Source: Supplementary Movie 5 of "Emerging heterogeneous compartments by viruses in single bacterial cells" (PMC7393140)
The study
The authors use live-cell fluorescence microscopy of E. coli with phage lambda to ask how viral DNA, bacterial DNA and new virus particles are arranged inside single cells.

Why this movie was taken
It belongs to the set that follows a bacterial chromosome site, attB, over time. Strain LZ1643 carries a lacO array at attB and a plasmid making LacI-EYFP (yellow, marks attB) and TetR-mCherry (red). TetR binds tetO arrays carried by the reporter phage λLZ1629; TetR not bound to phage DNA gives diffuse red signal. The phage also carries D-mTurquoise2, a capsid protein reporter. The supplement does not say whether this particular cell received phage. Four panels, left to right: Merge, attB, Replicated DNA (phage, red channel), Capsid; fluorescence is laid over phase contrast. Cells are on an M9-maltose agarose pad at 30 °C; the methods state one image set every 5 min. Printed clock runs 001 to 106 min. Scale bar length is not stated for the movie.

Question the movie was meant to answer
Where is attB in the cell over time, and what happens to the cell and to the red and capsid signals?

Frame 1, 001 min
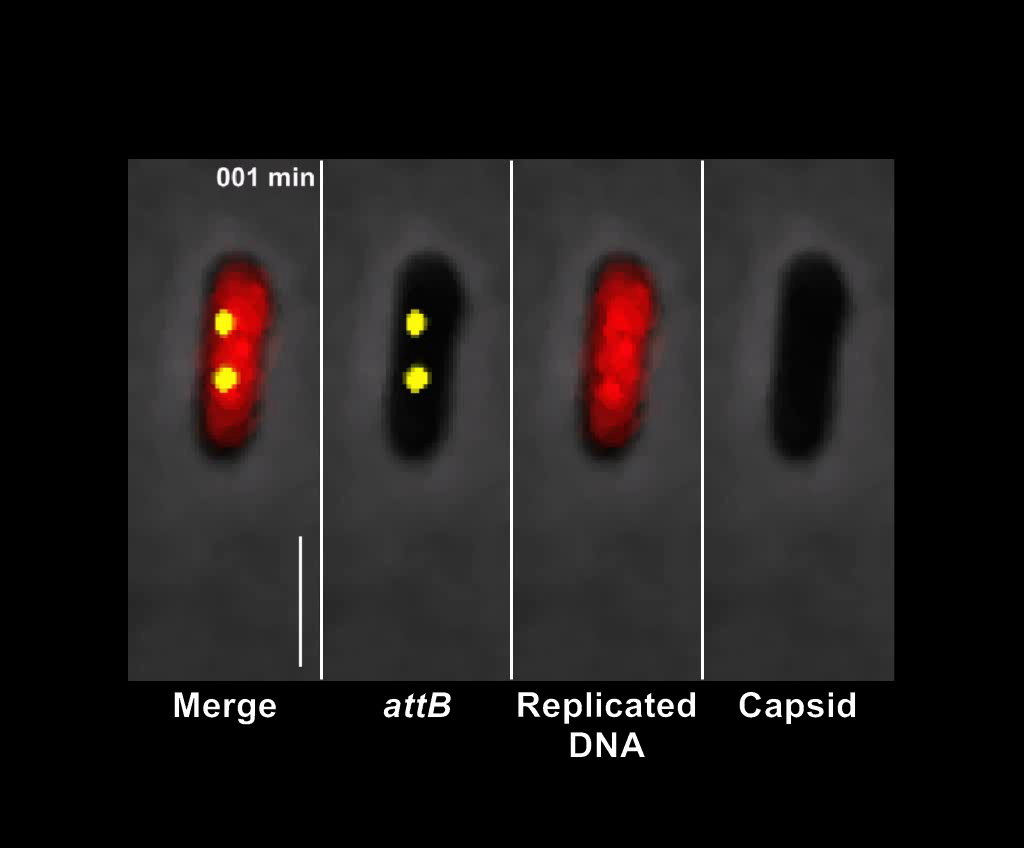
This is a single E. coli cell whose chromosome carries attB, the site where an incoming lambda genome can be integrated by the phage integrase. LacI-EYFP bound to the lacO array makes attB visible as a focus, so the number of foci gives a minimum count of separated copies. In a growing cell, replication duplicates attB and segregation carries the sisters apart, normally ahead of division. If reporter phage DNA is present and replicating, TetR-mCherry should gather on its tetO arrays, and late gene expression would add capsid signal from D-mTurquoise2. The movie asks whether attB keeps its ordinary segregation pattern or changes along with those viral signals.

At 1 min the cell already holds two resolved attB foci, one about a third of the way along its length and the other just past the middle, so the locus has been copied and the sisters have separated. No division constriction is evident. TetR-mCherry fills the cytoplasm with mild unevenness but no distinct focus, as expected for mostly unbound protein; the unevenness may reflect exclusion by the nucleoid. Capsid signal is absent, so there is no sign of late lytic expression. This fits an uninfected cell, but equally one too early in infection to show it.

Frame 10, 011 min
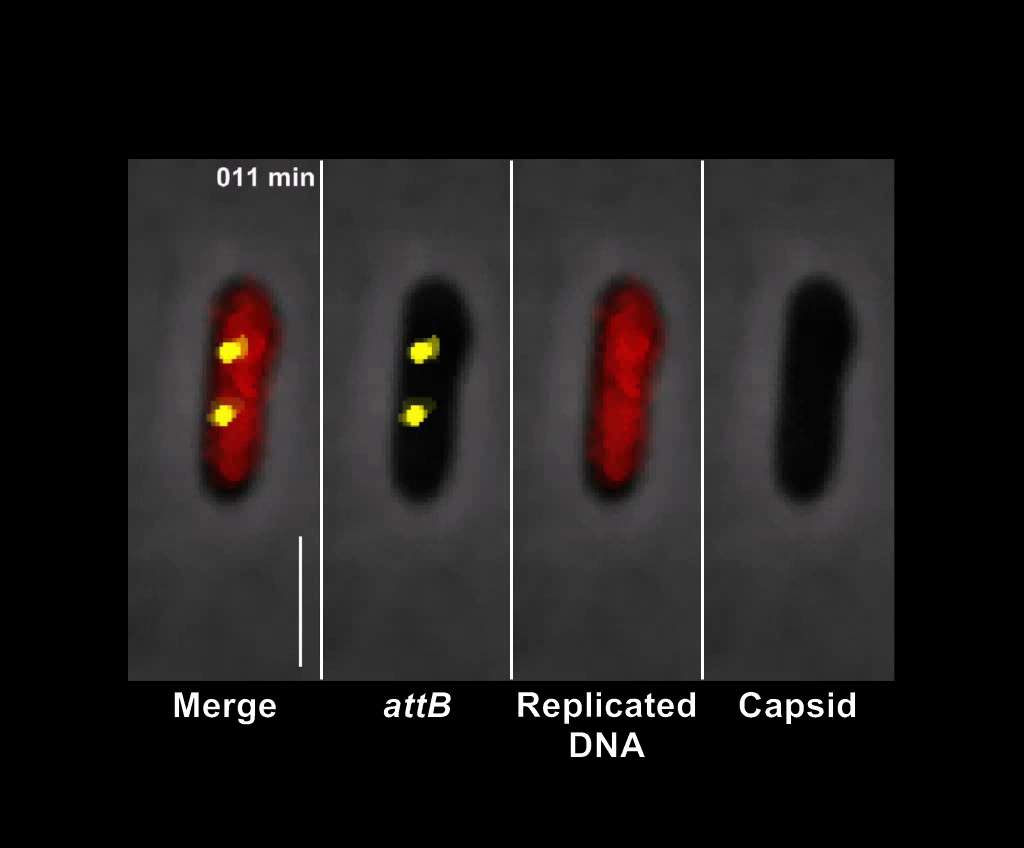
The cell is still growing, and its two attB copies begin to move apart, but not in step with that growth. Their spacing along the cell is unchanged at 6 min and then widens by roughly a sixth by 11 min, while the cell lengthens by about a tenth over the whole interval. A single late step could be locus motion as easily as segregation, so two foci over 10 min cannot show whether an expanding nucleoid or another force carries them. The focus in the bulged half is much larger at 6 min and smaller again at 11 min, which could be depth, LacI-EYFP occupancy or briefly unresolved copies. Each focus now has a faint shoulder, which could be local jiggling of the locus or a newly copied, unresolved sister; the count remains two.

TetR-mCherry stays diffuse but dims by nearly a third. Dilution by this much growth probably explains only part of that, with bleaching a possible contributor. With no red focus, no capsid signal and no constriction, the cell shows neither detectable phage replication nor the start of division, and early infection remains possible.

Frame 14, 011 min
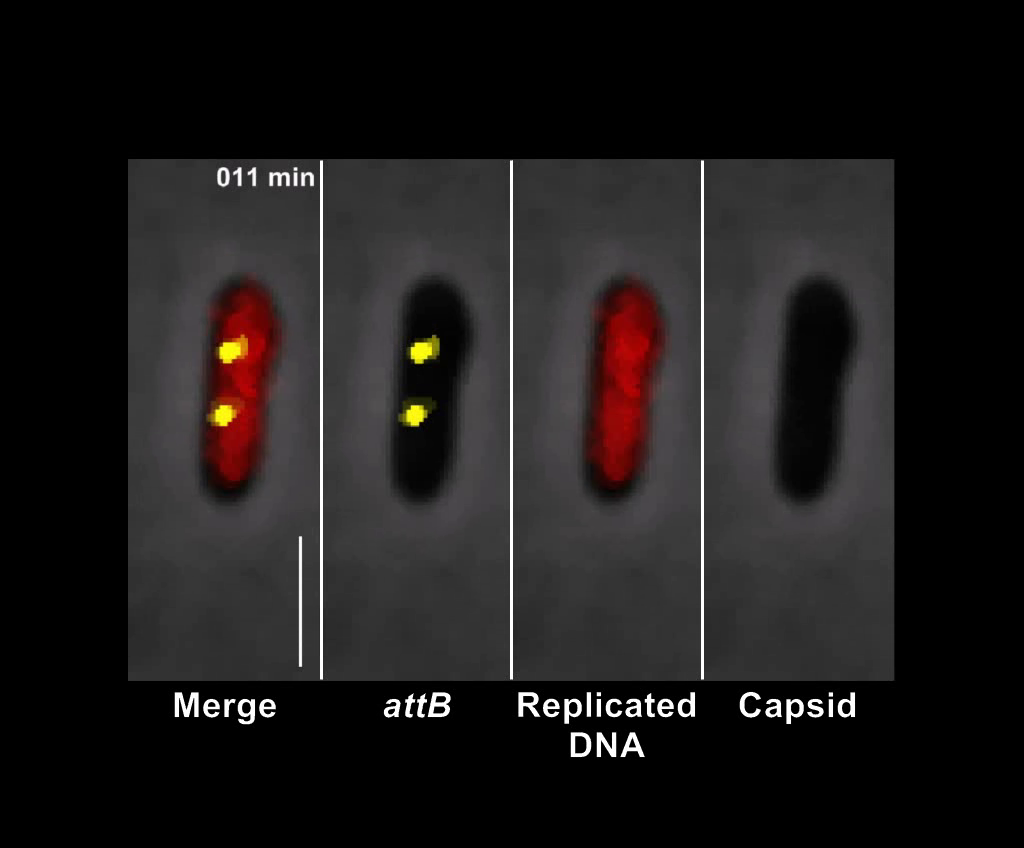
The cell has not visibly changed, because the printed clock still reads 011 min and this is the same time point held on screen. The two attB copies, the cell outline, the diffuse TetR-mCherry and the absence of capsid signal are all as they were, so nothing can be inferred about how fast the loci move or whether the cell has stopped growing. The faint shoulder beside each attB focus persists only because the image is repeated, and it does not yet favour a newly copied sister over local movement of the locus; a separate third focus would be needed to show further copying. Whether the cell is infected is a different question, and it also remains open: TetR-mCherry would have to gather on phage DNA to answer it.

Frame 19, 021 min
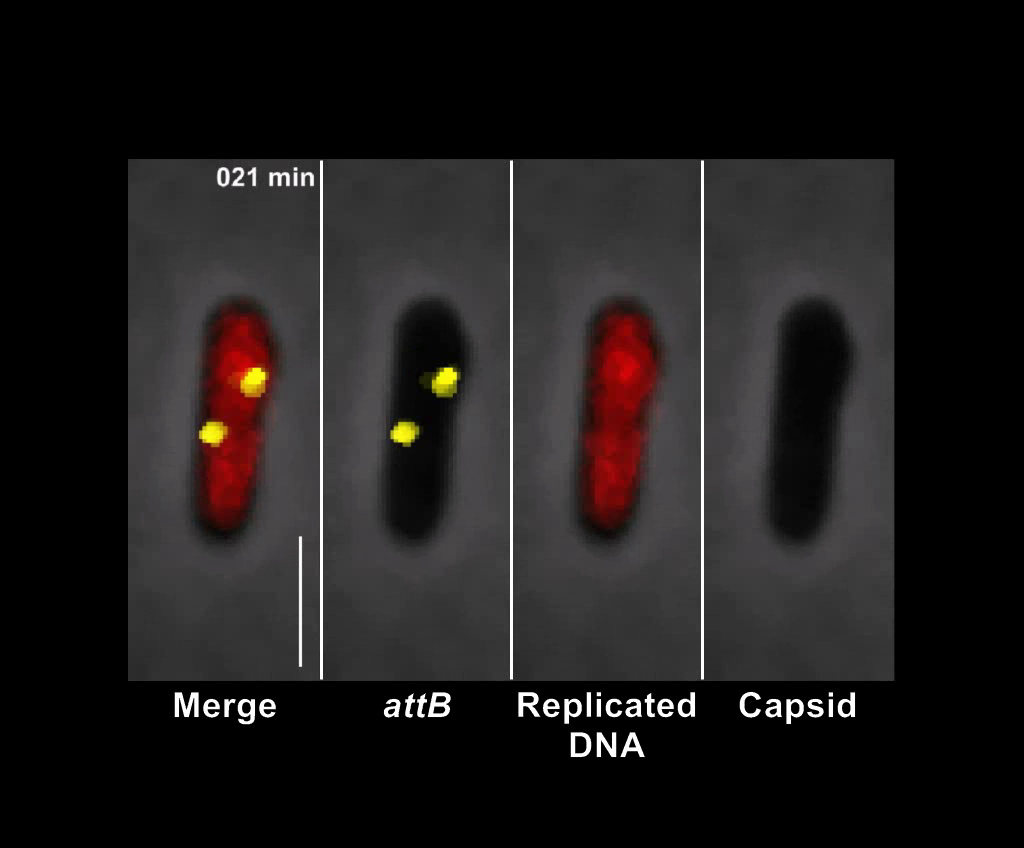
The two sister attB copies are wandering within the growing cell rather than separating steadily. The cell lengthens by almost another tenth, yet the foci, slightly farther apart along its axis at 16 min, are closer along it by 21 min. One has crossed to the opposite side of the cell, so the straight-line distance is nearly unchanged from 11 min. Thermal motion of the DNA and rearrangement of the nucleoid are likely causes; rolling of the cell is less likely because its bulge stays on the same flank. The faint shoulders come and go, favouring local movement over a stable third copy.

TetR-mCherry forms a broad, brighter patch in the bulged half at 16 min, which is still there at 21 min and stands out slightly more against the rest of the cell. It could be uneven free protein in the wider cell body or an early gathering on phage DNA, but no compact focus has formed. With no capsid signal or constriction, infection remains undecided.

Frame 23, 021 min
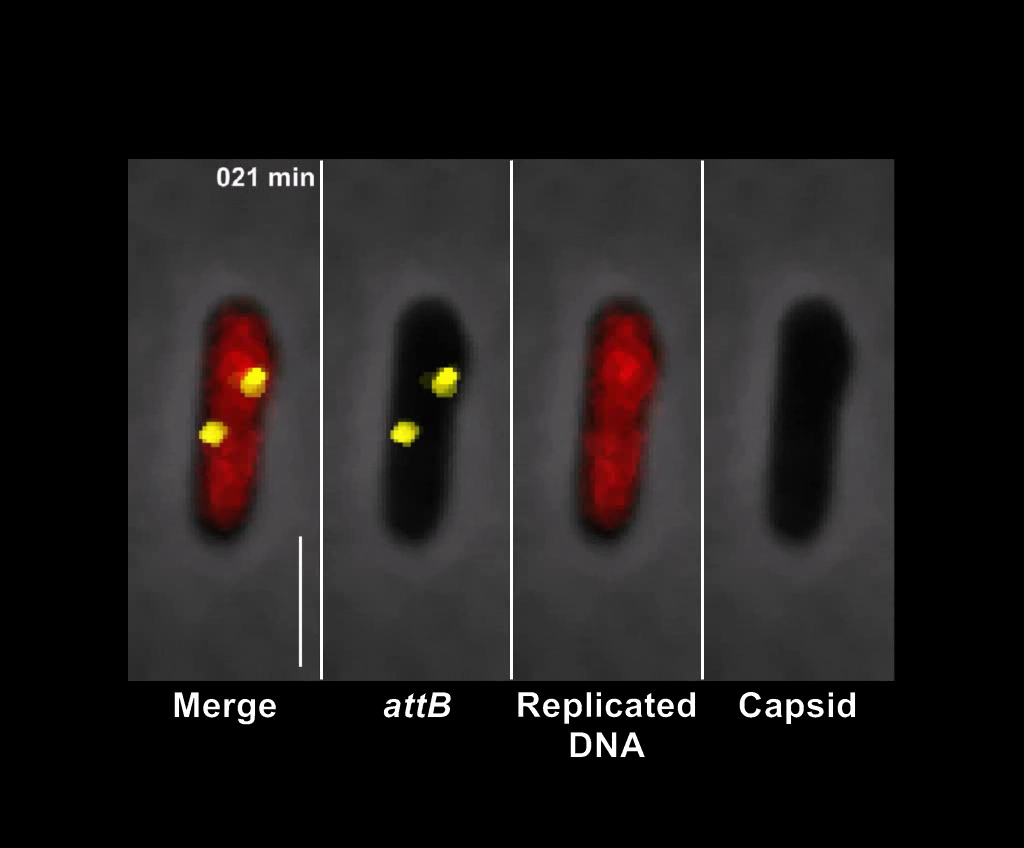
The cell shows no change because the clock still reads 021 min, so this is the same time point held on screen and says nothing about growth, attB movement or phage replication. The two attB copies still lie on opposite flanks, and the faint signal beside the one in the bulged half gains no support as a third copy from being repeated.

TetR-mCherry is still slightly concentrated in the bulged half, close to that attB copy but broader than an attB focus. The wider cell body there could hold more free protein in the light path, which would give such a patch without any phage DNA. A compact focus that brightens over later time points would instead point to TetR gathering on replicating tetO arrays. Capsid signal is still absent, so infection remains undecided.

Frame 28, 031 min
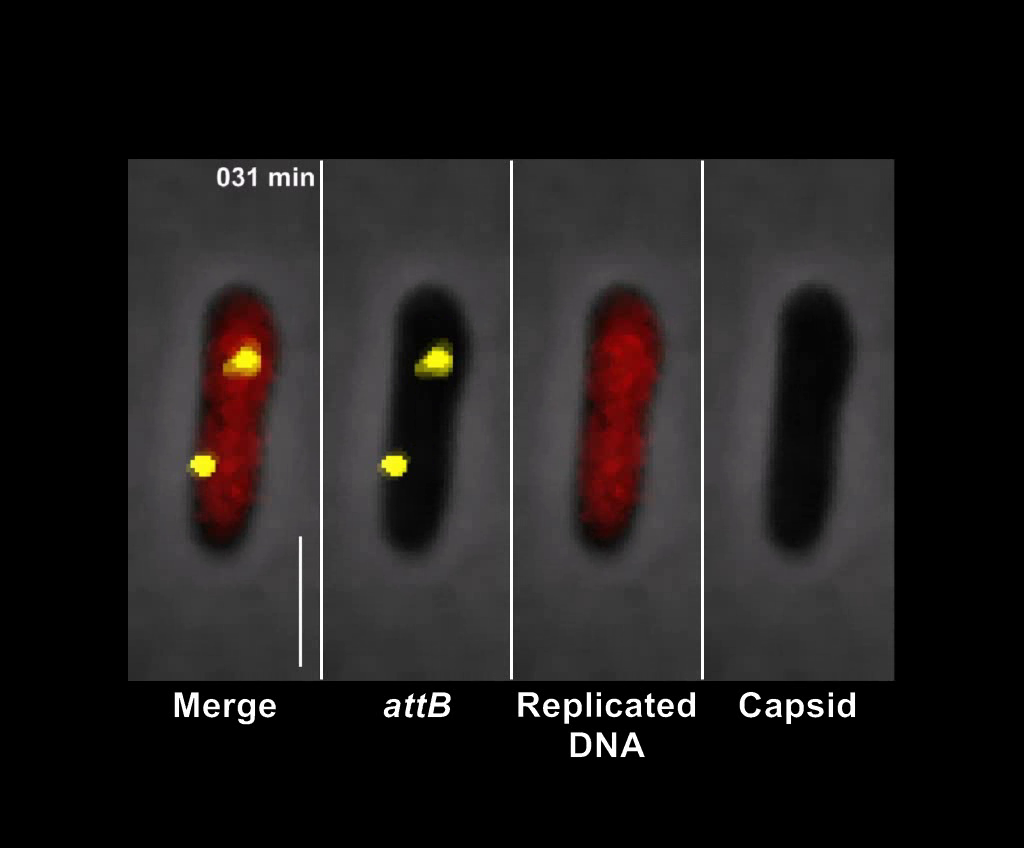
The two attB sisters have now moved well apart, toward the quarter positions of the growing cell. Their spacing along the cell roughly doubles while the cell lengthens by only about a tenth, so growth alone cannot account for it. All of that separation occurs by 26 min, when the copy in the bulged half reaches about a fifth of the way along the cell. It then drifts back while the other keeps moving poleward, leaving them about 0.3 and 0.7 of the way along. That approaches the quarter positions where daughter nucleoids typically centre before division, so sister nucleoids are probably disengaging, with random locus motion superimposed. The shoulders on the foci still change from one time point to the next, so the secure count stays at two.

TetR-mCherry keeps its bulged-half patch at 26 min and then becomes more even by 31 min, although that wider half stays somewhat brighter than the rest. A patch that flattens rather than sharpens weakens the case for TetR gathering on phage DNA. Capsid signal and constriction remain absent, so the cell so far resembles an uninfected one preparing to divide, though infection is not excluded.

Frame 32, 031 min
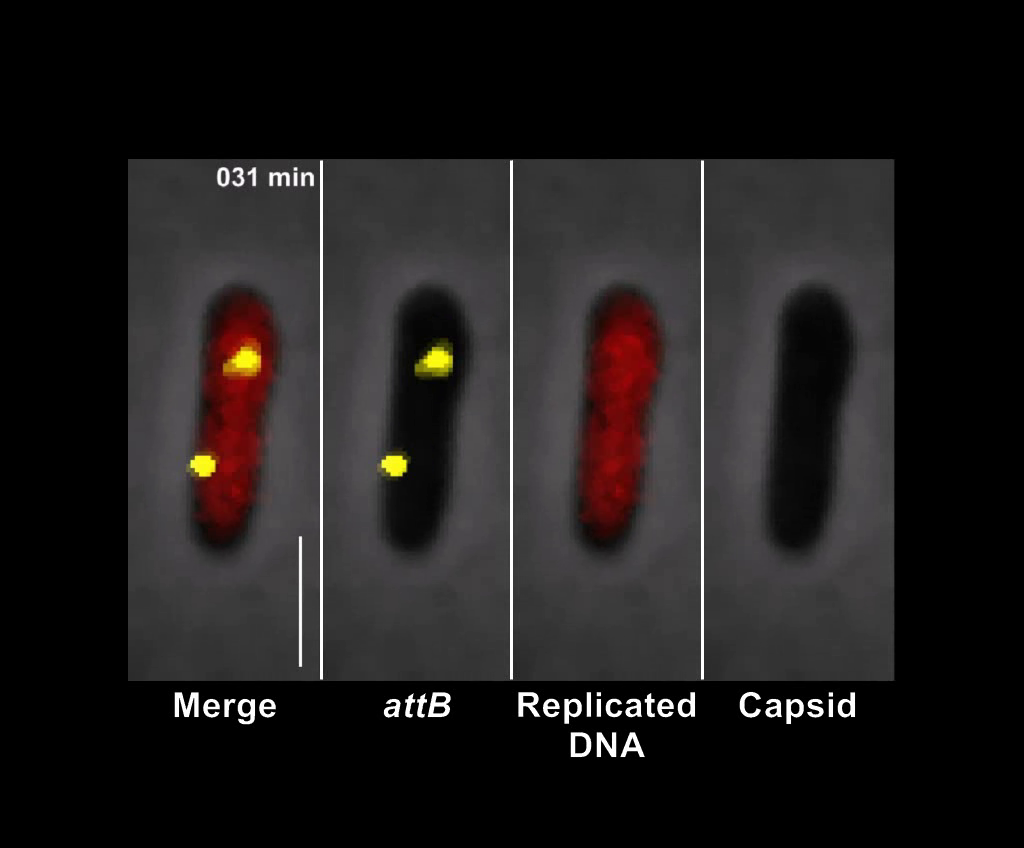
The cell has not visibly changed: the clock still reads 031 min, so this is the same time point held on screen and it adds nothing about growth, segregation or infection. The two attB sisters remain in opposite halves of the cell, and no constriction lies between them.

One detail bears on how the loci should be read. The attB copy in the narrower half sits right at the cell's edge, while its sister lies further inside the bulged half. The locus may be at the periphery of its nucleoid, close to the membrane, but a small offset between the fluorescence and phase images could exaggerate this, so position along the cell is safer evidence than position across it. TetR-mCherry remains grainy and spread through the cytoplasm, with no compact focus beside either attB copy, and capsid signal is absent. Infection is still undecided.

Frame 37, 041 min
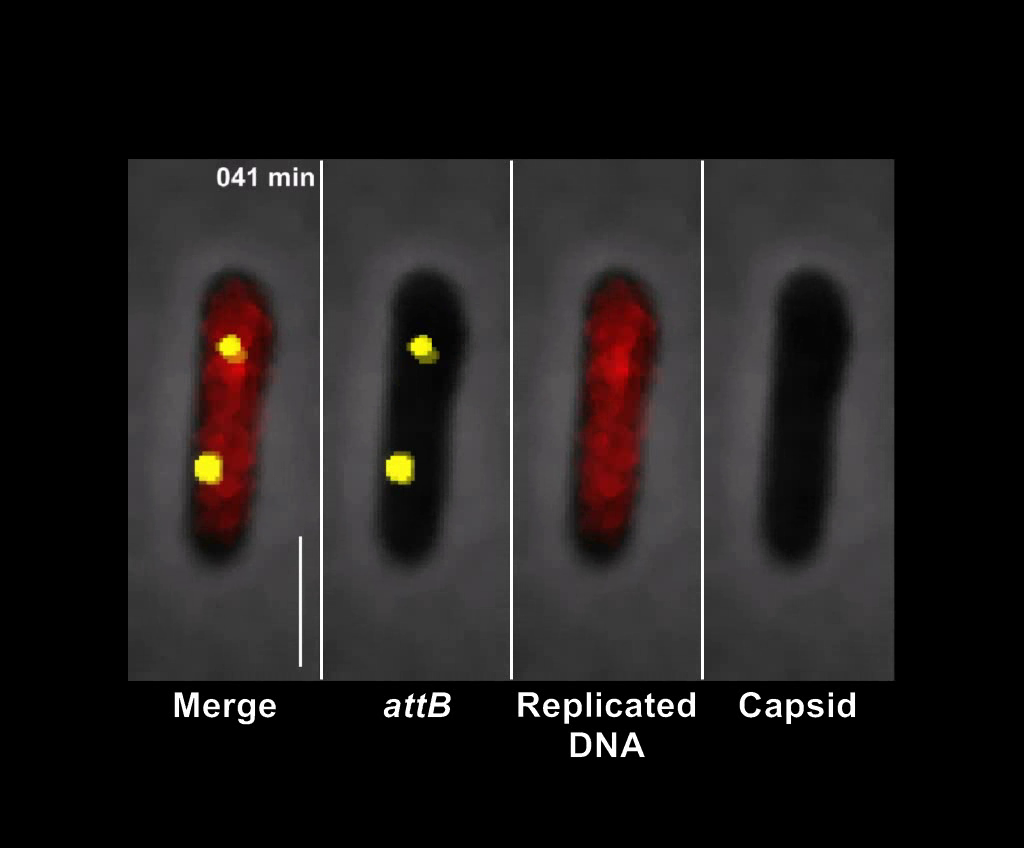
The two sister attB copies stay in opposite halves of the cell, but one makes a brief trip inward, so segregation has not fixed them in place. By 36 min the copy in the bulged half has moved toward midcell, and its focus is smaller and dimmer. By 41 min it is back about a quarter of the way along the cell. Its sister stays near two-thirds along, still near the cell edge, while that focus grows larger. Random motion of the locus within a mobile nucleoid probably explains the excursion. The changes in focus size could reflect depth relative to the focal plane or LacI-EYFP occupancy; a newly copied, unresolved sister in the larger focus is possible but unproven.

The cell lengthens by about another tenth without visible constriction, so growth continues. TetR-mCherry forms small, shifting patches. The bulged half again holds a broad one at 36 min, and by 41 min its brightest part lies just inward of the attB copy there. Patches recur in this wider half but change shape each time and stay broad, so uneven free protein is the simpler reading and early binding to phage DNA is not excluded. Capsid signal remains absent, leaving infection undecided.

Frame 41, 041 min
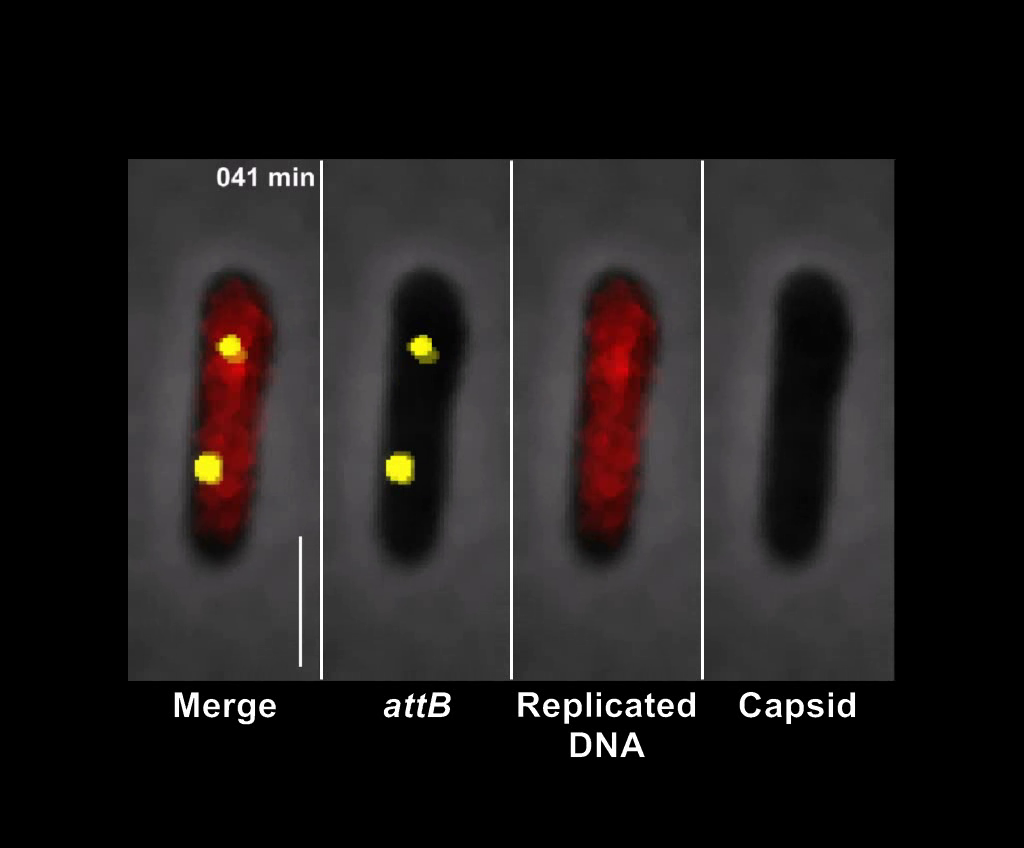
The cell shows no change because the clock still reads 041 min: this is the same time point held on screen, so it adds no evidence about growth, attB movement or infection. The two attB sisters remain in opposite halves without a visible constriction between them, and capsid signal is still absent.

The held image does bear on where TetR-mCherry sits. Its signal runs through midcell and fades toward both poles, most clearly at the narrower one, with no gaps around the attB foci. This gives little support to my first suggestion that the nucleoid excludes it. Weak, nonspecific binding of TetR to chromosomal DNA could produce this distribution, although the tapering poles also put less protein in the light path. The patch just inward of the bulged-half attB could therefore be uneven background or early binding to phage DNA; only persistence and brightening at later time points would favour phage replication.

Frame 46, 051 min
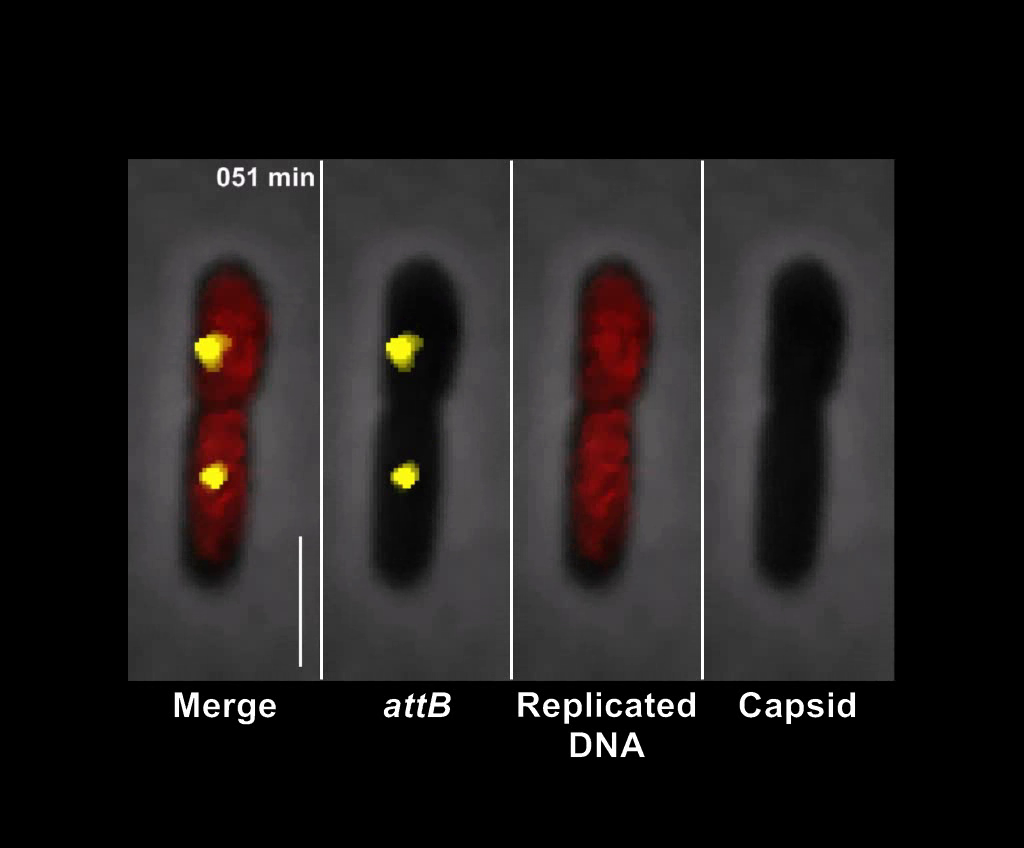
The cell has begun to divide, with one attB sister on each side of the division site. A constriction that was barely suggested at 46 min is clear by 51 min, just inward of the bulge, and TetR-mCherry dips there. FtsZ-directed septum growth is probably narrowing the envelope; the waist is still about two-thirds of the cell's greatest width, so the dip most simply reflects less cytoplasm there and does not show that the daughters are sealed apart. The cell also lengthens by roughly an eighth, and attB stays about 0.3 and 0.7 along it, which puts each copy inside its own future daughter, somewhat toward the division site.

The loci still move across the cell width: by 46 min the bulged-half focus shifts to the edge and enlarges, while its sister moves inward and shrinks. That shrinkage weakens my suggestion of a new copy in the latter.

The TetR-mCherry patch near the bulged-half attB has gone by 46 min, arguing against growing phage replication there. With no capsid signal either, the cell behaves like an uninfected one, though silent infection remains possible.

